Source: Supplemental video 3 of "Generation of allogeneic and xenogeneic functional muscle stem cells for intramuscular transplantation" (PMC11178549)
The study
The authors inject mouse induced pluripotent stem cells (iPSCs) into mouse or rat embryos, isolate iPSC-derived muscle stem cells (satellite cells) from the resulting chimeras, and test them in culture and after transplantation. The iPSCs come from dystrophin-mutant Dmd-mdx mice, had the mutation edited by CRISPR/Cas9, and carry a Pax7-nGFP reporter.

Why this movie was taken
It is part of an in vitro comparison of muscle cells from different sources. The myoblasts came from intraspecies chimeras made with Pax7-Cre; Rosa26-lsl-DTA host blastocysts, in which the host's own Pax7-expressing cells are killed by diphtheria toxin A. They were then put through a differentiation protocol that yields multinucleated myotubes. Single panel, greyscale, apparently transmitted light; no fluorescent marker is shown. The file has 81 frames; frame interval, total duration and scale are not stated, and no clock or scale bar is visible in the frames seen.

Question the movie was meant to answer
How do the differentiated myotubes behave in culture over the recording, and do all parts of the field behave alike?

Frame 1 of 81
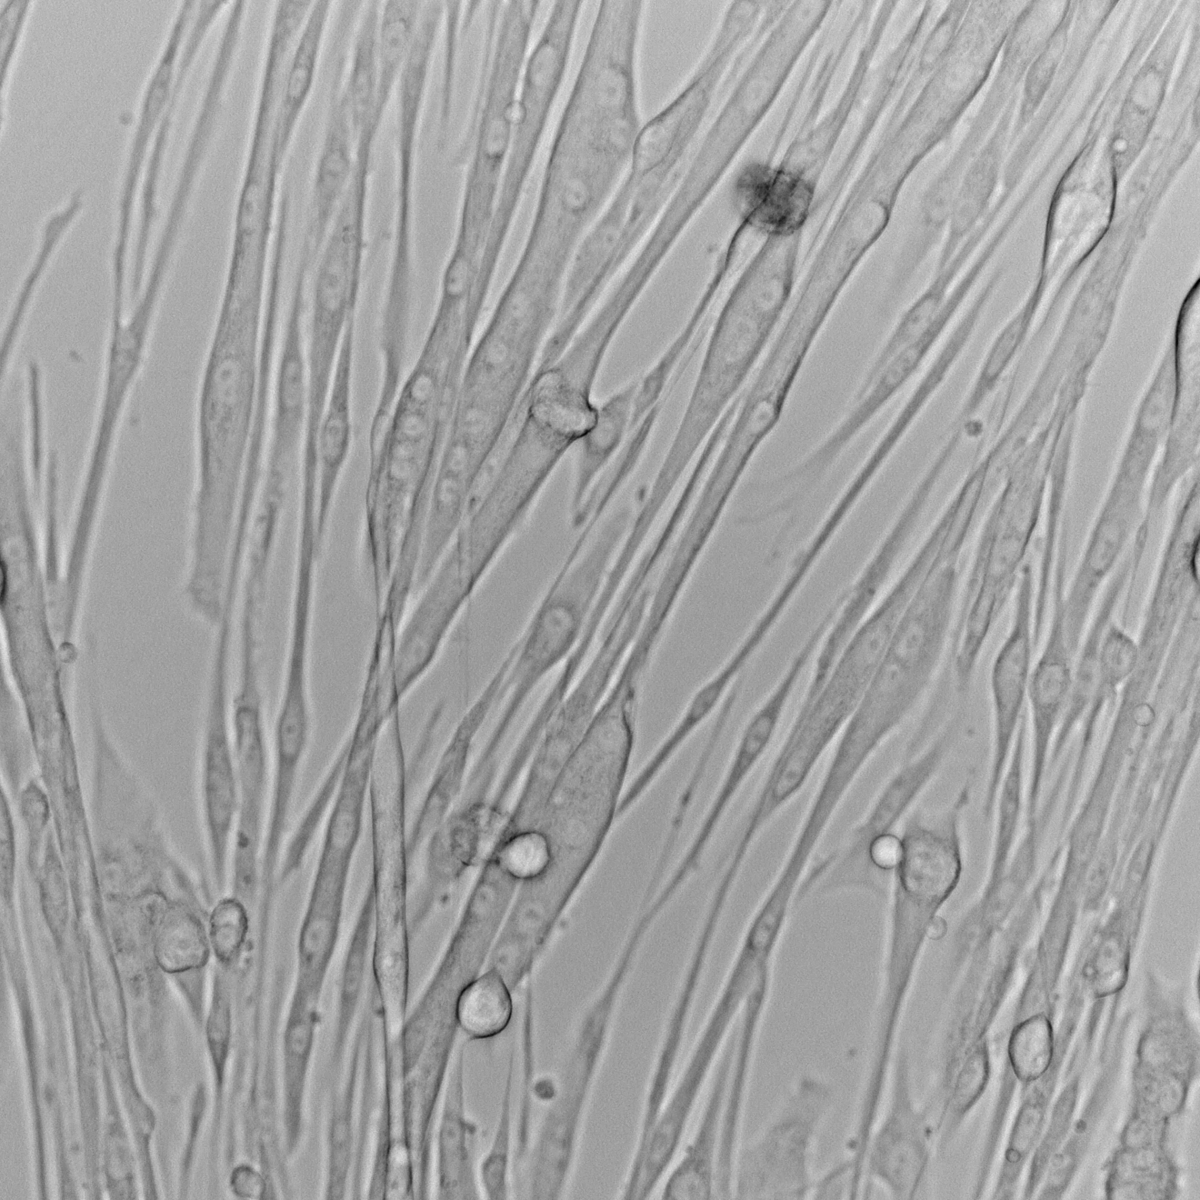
These satellite-cell-derived myoblasts have already differentiated into a dense culture of myotubes. Because diphtheria toxin kills the host's own Pax7-expressing cells, the muscle cells should descend mainly from the CRISPR-edited donor iPSCs, although nothing in this unlabelled image shows their origin or their dystrophin.

In skeletal muscle generally, myoblasts leave the cell cycle, align and fuse through Myomaker and Myomerger, then assemble actin and myosin into sarcomeres. Membrane depolarisation releases calcium from the sarcoplasmic reticulum and the sarcomeres shorten, while dystrophin ties the cortical actin to the membrane and matrix. Cultured myotubes often twitch without any nerve, and the recording can test whether these do, and whether each fibre acts alone or neighbours move together.

Fusion is well advanced here: long, roughly parallel tubes hold several pale nuclei with distinct nucleoli, some in rows and others clustered in wider segments. Slender spindle cells between them, some apparently with one nucleus, are probably unfused myoblasts or thin young myotubes. The rounded cells may be detached, dying or retracted, and the dark granular clump is probably dead-cell debris. I cannot resolve clear cross-striations, so sarcomere maturity is open, and a single still cannot show whether any myotube is contracting.

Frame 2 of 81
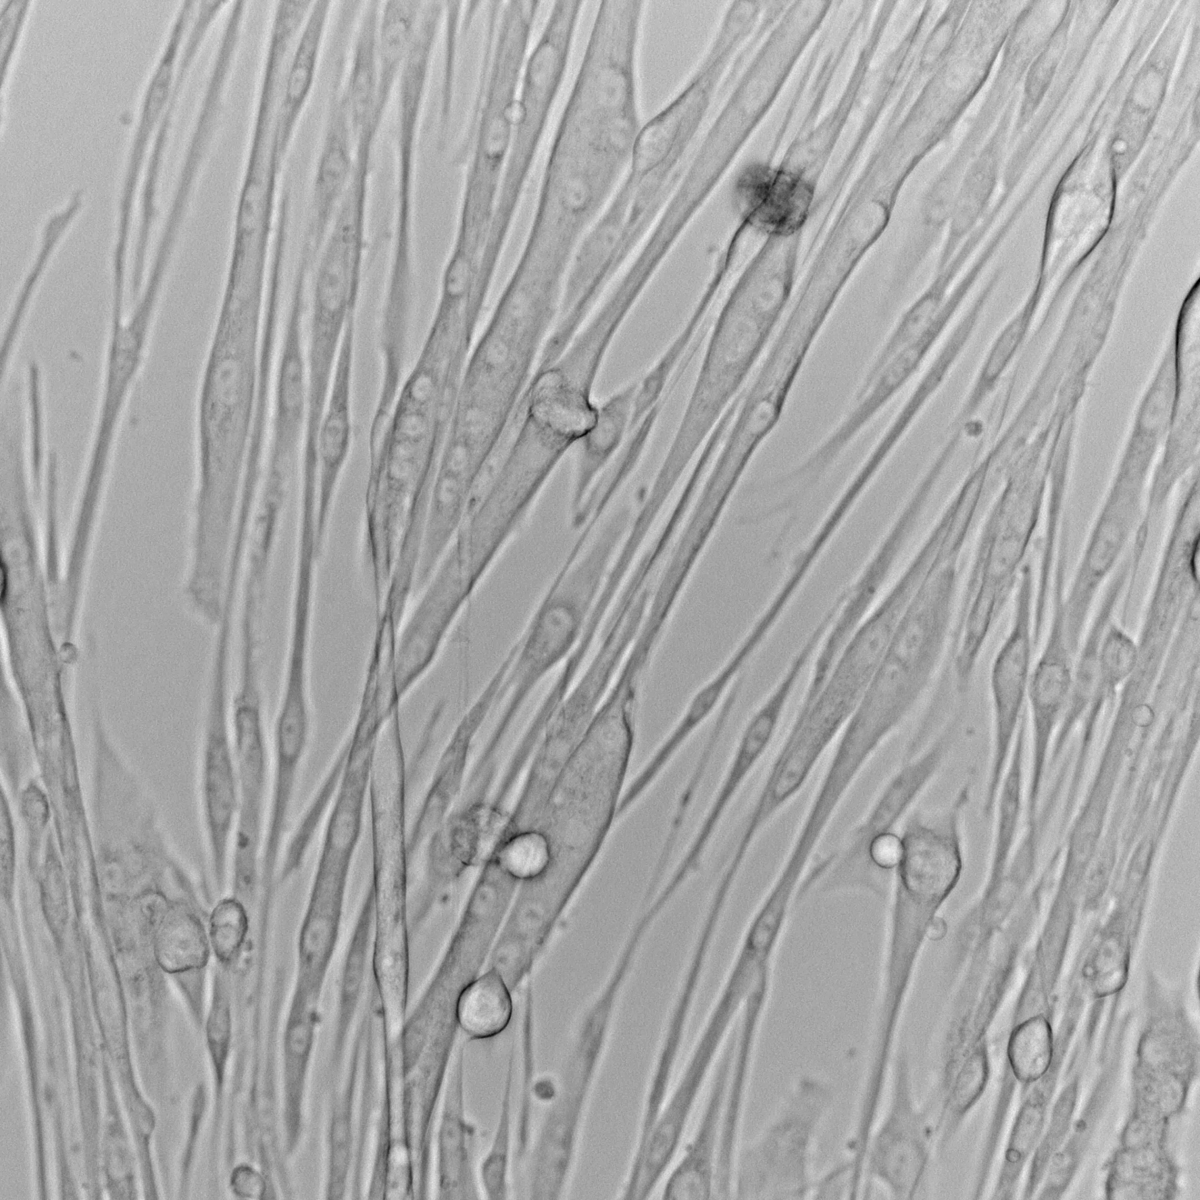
Most myotubes hold their length and shape over this single frame step, but the field is not wholly at rest. A line of slender fibres running between the bright spindle-shaped cell and a pair of rounded cells shortens a little: the spindle-shaped cell and the fibre below it slide toward the rounded pair, which shifts the opposite way to meet them. Ends drawn together in this way point to contraction within the line, not drift. The thin fibre edging the gap beside these cells also shifts by a small step. Calcium release in one of these fibres is the likely cause, although calcium is not reported here.

The wide multinucleated tubes keep their edges and their nuclei stay in the same places, as do the narrow tube crossing the others and the rounded cells lying on the broad tubes. For those fibres, one matching pair cannot separate rest from missing excitation-contraction coupling or immature sarcomeres. It says nothing about whether corrected dystrophin is present.

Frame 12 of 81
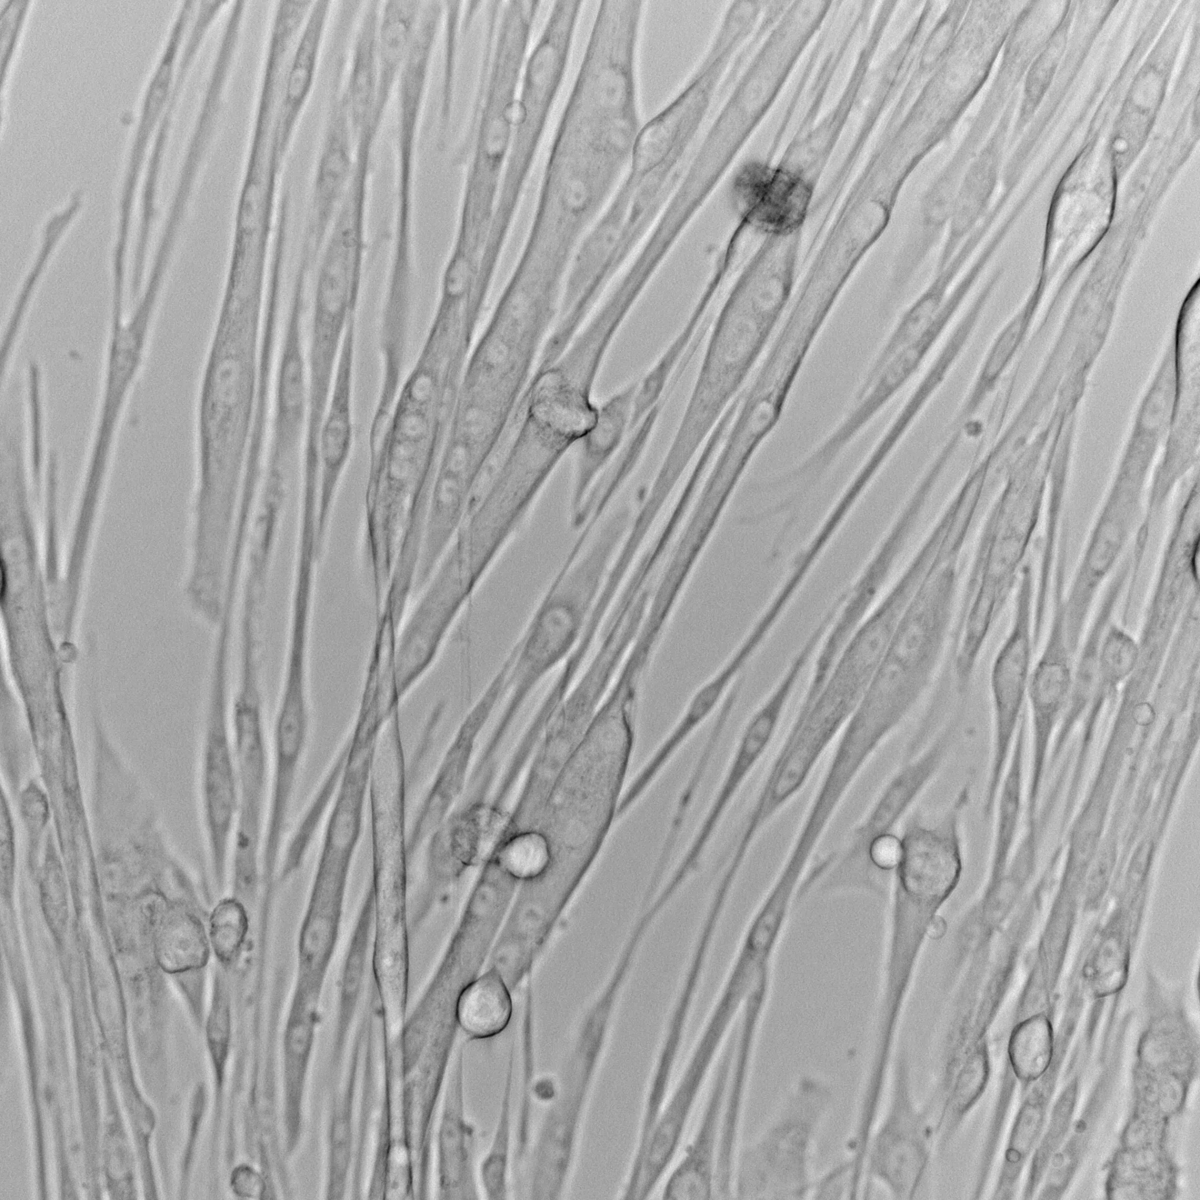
The outermost bundle, beside the spread granular cell, contracts and relaxes rhythmically through this stretch. A swelling on its slender tube slides along the fibre axis by about a third of a nuclear length and back. The bundle is pulled short around frames 4 and 10 and re-extended around frames 7 and 12, so one cycle takes about six frames. In the pulled state its thick tube is wider and more kinked, as a shortening fibre of constant volume should be. Repeated calcium release and SERCA reuptake could drive the cycle. Because frames 2 and 12 fall at the same phase, comparing only those two would hide it.

Activity is patchy. The dark clump jerks at frames 8, 10 and 12, and a slender fibre lower down moves in the same frames, so a twitching fibre probably tugs the attached debris. The slender fibres between the spindle-shaped cell and the rounded pair also keep moving along their axis.

The wide multinucleated tubes keep their nuclei in place. They may be resting between calcium releases or not yet able to contract. I see no fusion or migration, which suits a short recording aimed at contraction.

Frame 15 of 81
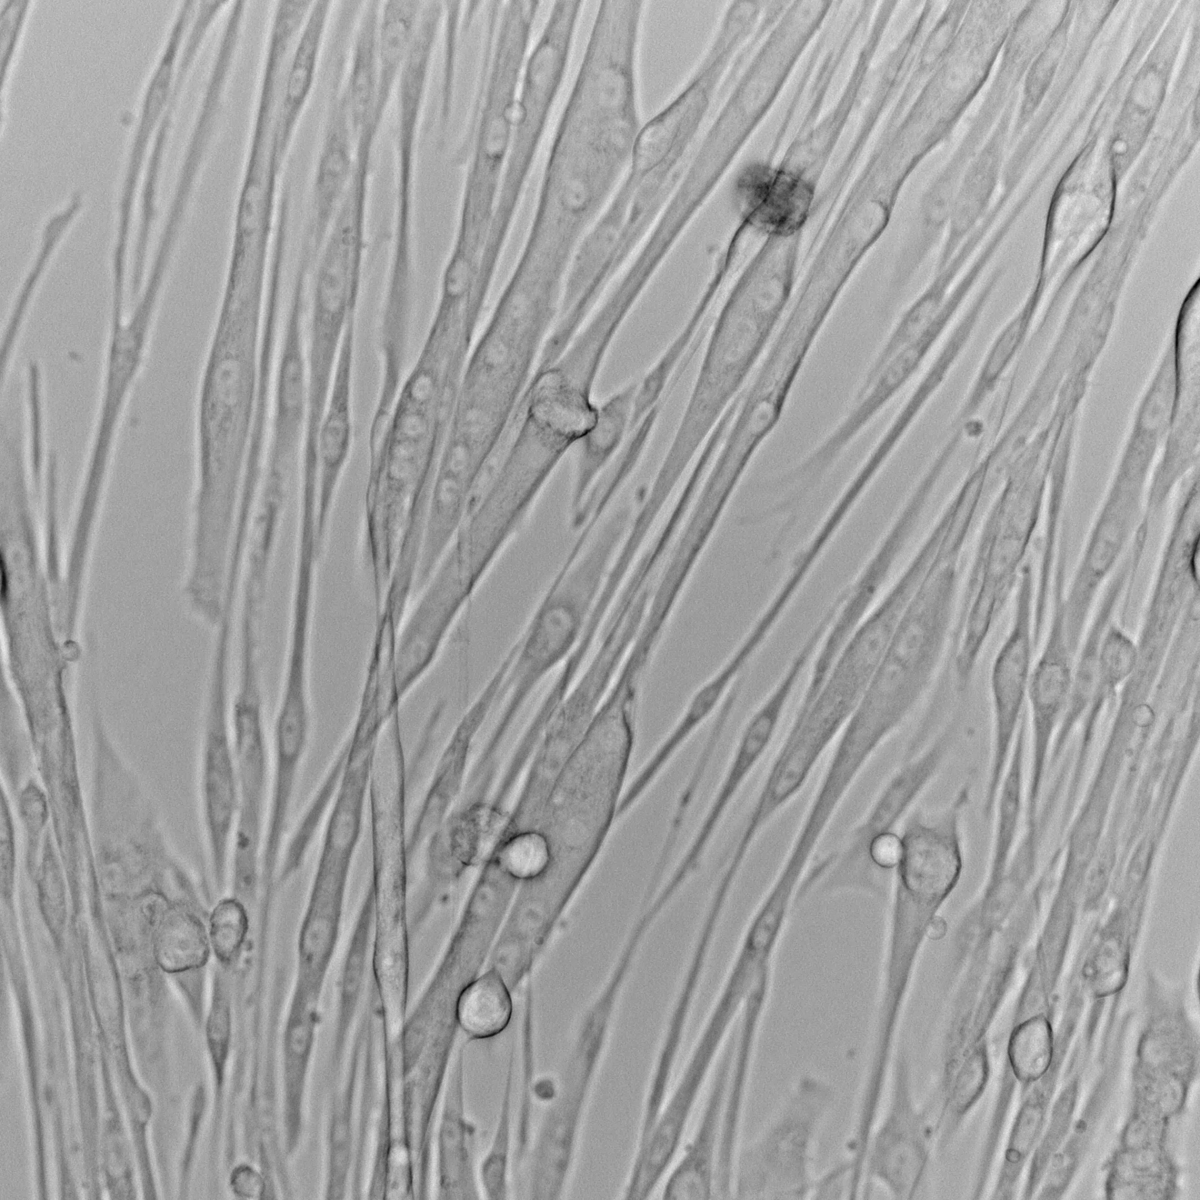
The outermost bundle goes through its next contraction. It is extended at frames 12 and 13, then by frames 14 and 15 the swelling on its slender tube has slid up the fibre axis by about a third of a nuclear length, and the small round body attached to the bundle is pushed toward the gap. The cells across the gap stay put. This comes on schedule, again about six frames after the last pull, so a self-sustained rhythm of calcium release is more likely than passive tugging, although a fibre outside the view could still set the pace.

Other fibres act on their own schedules. The thin fibre edging the gap near the spindle-shaped cell twitches once at frame 13 and is back at frame 14. The line between the spindle-shaped cell and the rounded pair shortens at frames 14 and 15. The dark clump returns from its frame 12 jerk and rests.

The wide multinucleated tubes keep their nuclear spacing and edges, so the force in the beating fibres does not visibly recruit them.

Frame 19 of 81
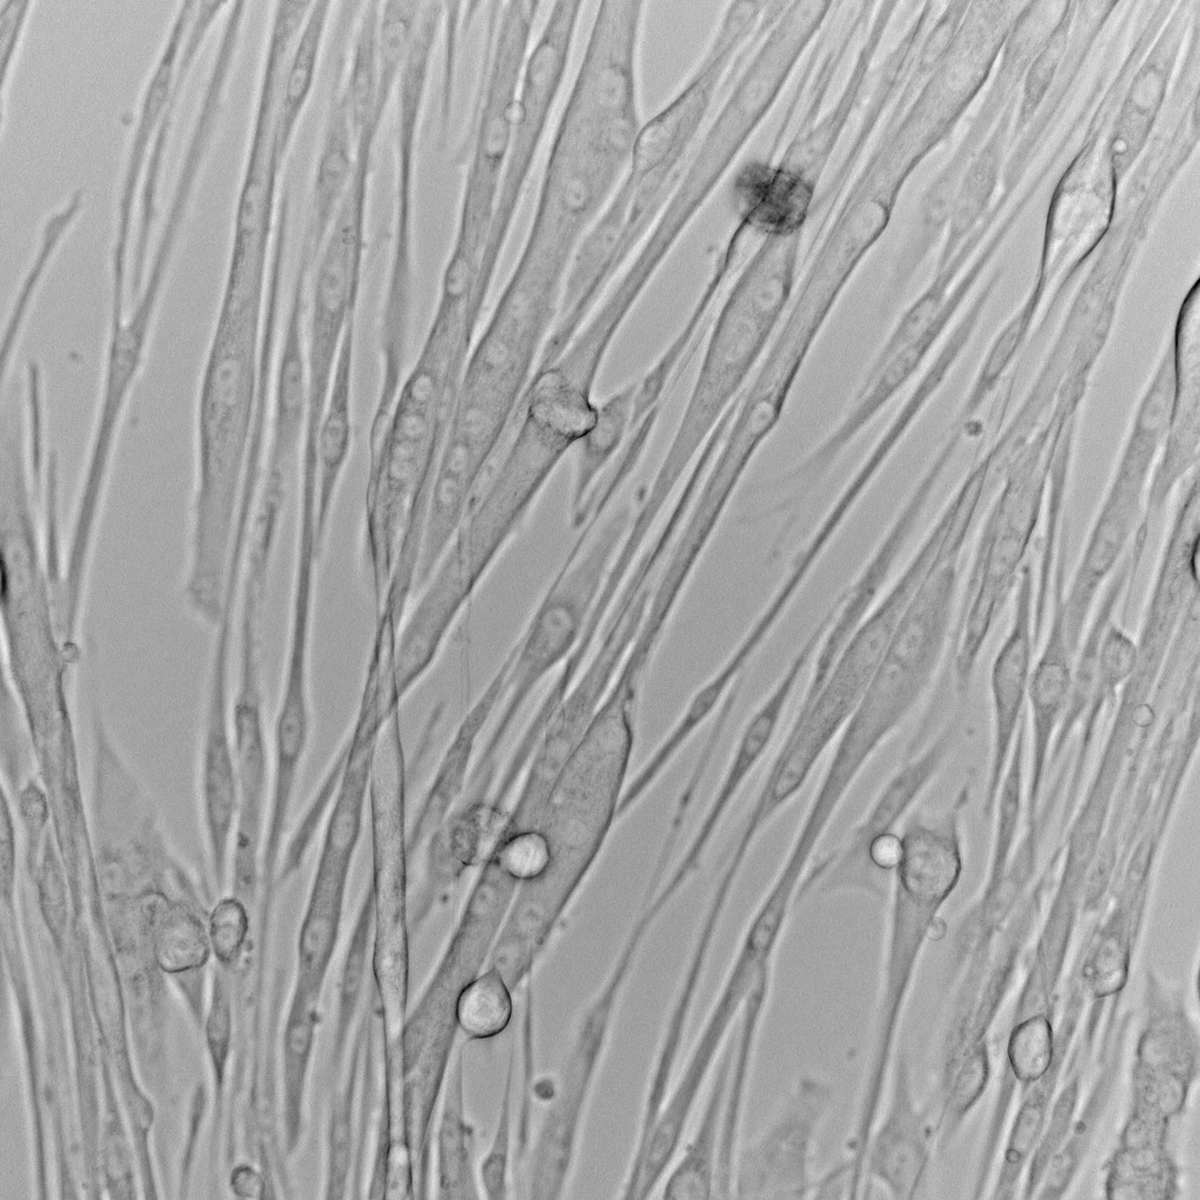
The outermost bundle relaxes and begins another beat. From its shortened state at frames 15 and 16 the swelling slides back down the fibre axis to the extended position at frames 17 and 18, then starts upward again at frame 19. The extended position is nearly the same each time, as expected if cross-bridges detach and elastic elements restore a fixed resting length. This supplies the recoil that the frame 15 shortening needed.

At frame 19 the thin fibre edging the gap twitches again, six frames after its last twitch, and the slender fibre that moved with the clump earlier shifts too, while the clump itself moves only slightly.

The wide multinucleated tubes keep their nuclei, and their tapered ends stay anchored. Spontaneously active and visibly silent fibres therefore lie in the same dish. The silent ones may have working calcium release and be between contractions, or may have immature excitation-contraction coupling.

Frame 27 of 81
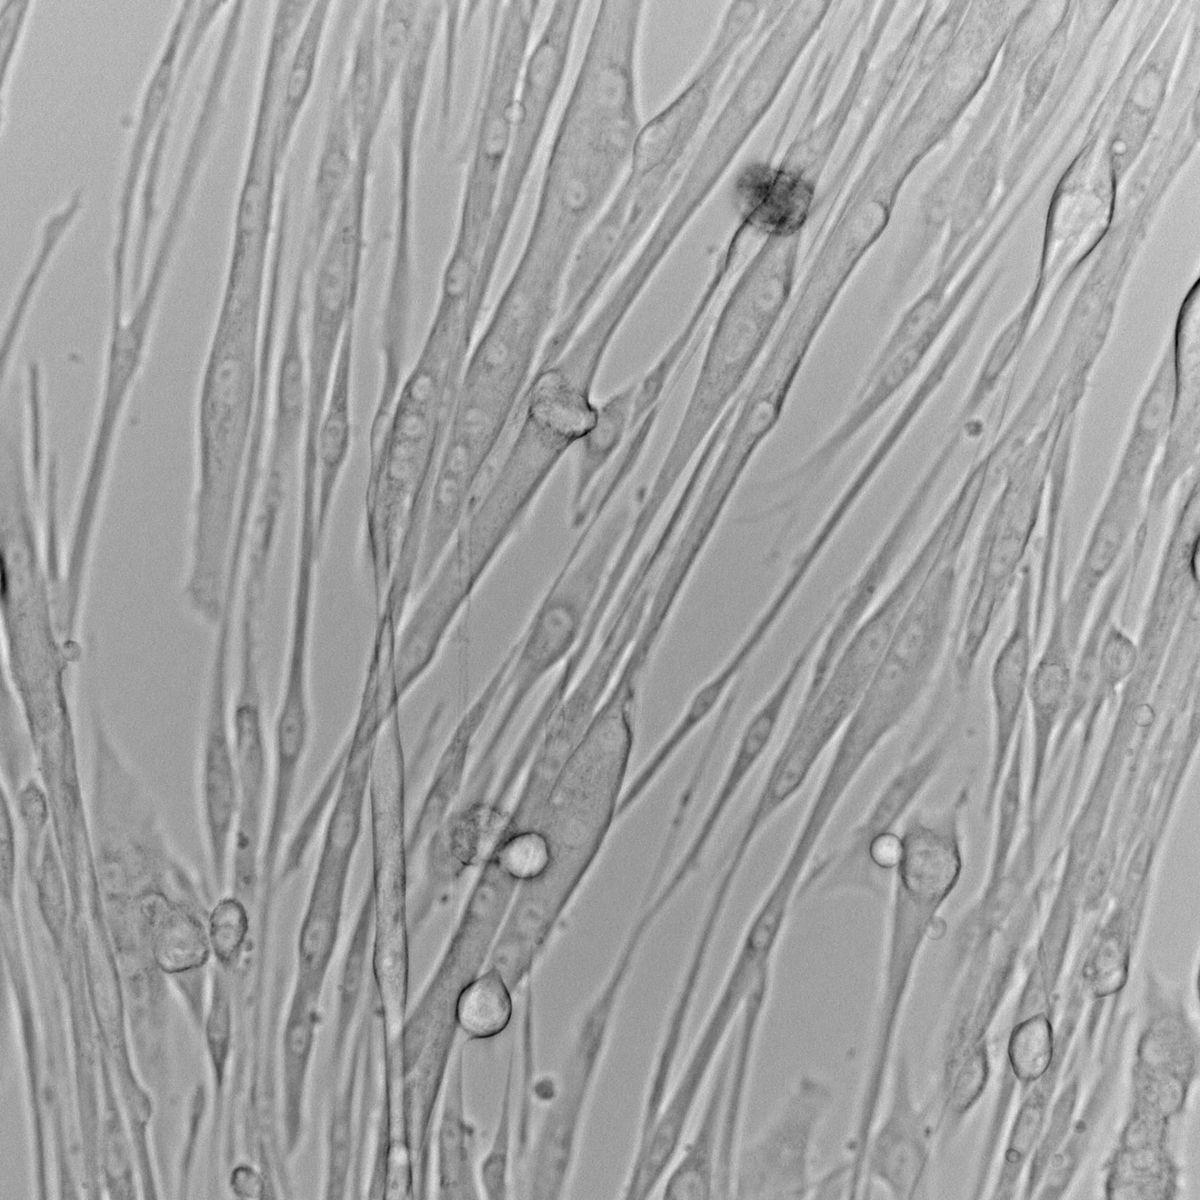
The outermost bundle keeps beating while the wide tubes stay quiet. It is fully shortened by frames 20 and 21, stays extended through frames 23 to 25, and is shortened again at frame 27. The steady pause at the extended end makes that the likelier resting length, with the brief opposite state the contraction.

The fibres near the spindle-shaped cell also draw together at frames 22 to 23 and 26 to 27. The thin fibre at the gap edge twitches at frame 25, and the clump and its partner fibre jerk at frames 21 and 24. These events do not share one timing, so separate excitable fibres probably fire independently, each with its own calcium release.

The field therefore does not behave alike. The wide tubes keep their rows of nuclei at the same spacing and could be resting or immature. All tubes keep smooth edges with no new blebbing or retraction, so even the beating fibres show no sign of acute injury here, but this does not test dystrophin function.

